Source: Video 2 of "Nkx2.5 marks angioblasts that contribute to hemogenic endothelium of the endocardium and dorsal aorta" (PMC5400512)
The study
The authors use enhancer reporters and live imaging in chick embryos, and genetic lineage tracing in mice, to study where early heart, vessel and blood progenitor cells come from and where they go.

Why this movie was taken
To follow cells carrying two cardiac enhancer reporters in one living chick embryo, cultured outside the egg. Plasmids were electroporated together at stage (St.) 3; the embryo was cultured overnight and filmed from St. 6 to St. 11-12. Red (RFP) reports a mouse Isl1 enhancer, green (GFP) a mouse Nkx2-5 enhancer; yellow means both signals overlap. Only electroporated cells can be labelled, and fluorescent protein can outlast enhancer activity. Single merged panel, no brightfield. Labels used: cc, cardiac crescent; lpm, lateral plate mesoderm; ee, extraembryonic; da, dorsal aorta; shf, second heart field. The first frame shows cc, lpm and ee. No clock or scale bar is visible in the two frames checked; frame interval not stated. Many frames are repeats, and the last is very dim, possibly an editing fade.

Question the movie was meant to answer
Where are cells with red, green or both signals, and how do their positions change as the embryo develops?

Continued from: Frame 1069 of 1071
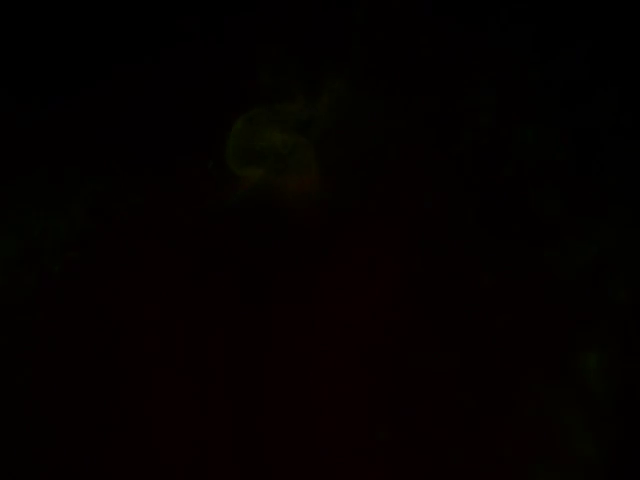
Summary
Isl1 and Nkx2-5 enhancers are active in mesoderm that builds the chick heart, and Nkx2-5-en also in mesoderm outside it. The film gives only frame numbers, so real times within St. 6 to 11-12 are unknown. At frame 195, double-positive cells fill two separate crescent arms, and the labelled population continues into lateral and extraembryonic mesoderm. By 401-473, foregut closure has drawn the arms to the midline, where they touch. By 503-599 they merge into a bulging tube. Brief mismatches between the reporters at both walls (635-695) suggest that it starts to beat. By 671-713 the tube is asymmetric, and it probably loops through 877. Nkx2-5-en comes to dominate the tube by 671 and gains no more afterwards, while Isl1-en persists at the inlet, probably because less mature myocardium lies there. Second heart field strands converge on the outflow. Extraembryonic cells become mostly Nkx2-5-en-positive clumps and chains, probably early vessels or blood, which first drift away from the heart. From 767, a clearer cell trail links them to the inflow. From about 925 the image is held, and from about 1035 it fades.

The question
The movie answers this partly. It shows tissue positions clearly: both reporters overlap in the crescent and extend into extraembryonic mesoderm (195), and double-positive bands converge and fuse (401-599). Later, Nkx2-5-en dominates the looped tube, Isl1-en marks the inlet, and mixed-reporter cells lie beside the outflow and along the trail to the inflow (713-1051). It does not show whether individual extraembryonic cells enter the heart. The authors mark migration through the inflow at 503, and the aligned cells fit it, but folding, focus changes and local reporter activation could give the same picture. Paths near the dorsal aorta also stay unresolved. The diffuse medial Isl1-en signal brightens together with unlabelled background (671-713), so it does not map enhancer activity. The held images and final fade (1043-1069) add nothing.

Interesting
1. The Isl1-en share of extraembryonic clumps falls by about a third between 323 and 401, whereas the inlet keeps Isl1-en to the end. Isl1 enhancer activity may end early in vascular or blood progenitors. I am moderately sure of the pattern, because background also changes, and less sure of the cause. Short-lived reporters, with in situ hybridisation for endogenous Isl1, would test it.

2. A large, round Nkx2-5-en cell or small cluster lies at the inflow at 503 but beside the heart's front half by 713, later approaching the outflow. It may migrate independently in another plane. I am fairly sure it bypasses the inflow, but its identity is unknown. Photoconversion, three-dimensional imaging and endothelial or blood markers would help.

3. Isl1-en is stronger in the inflow arm on the side of the small lobe (503, 713, 1051). Left-right signals might delay differentiation there, but uneven electroporation is equally plausible, so confidence is low. Several embryos with a ubiquitous co-electroporated control, and disturbed Nodal signalling, would test it.

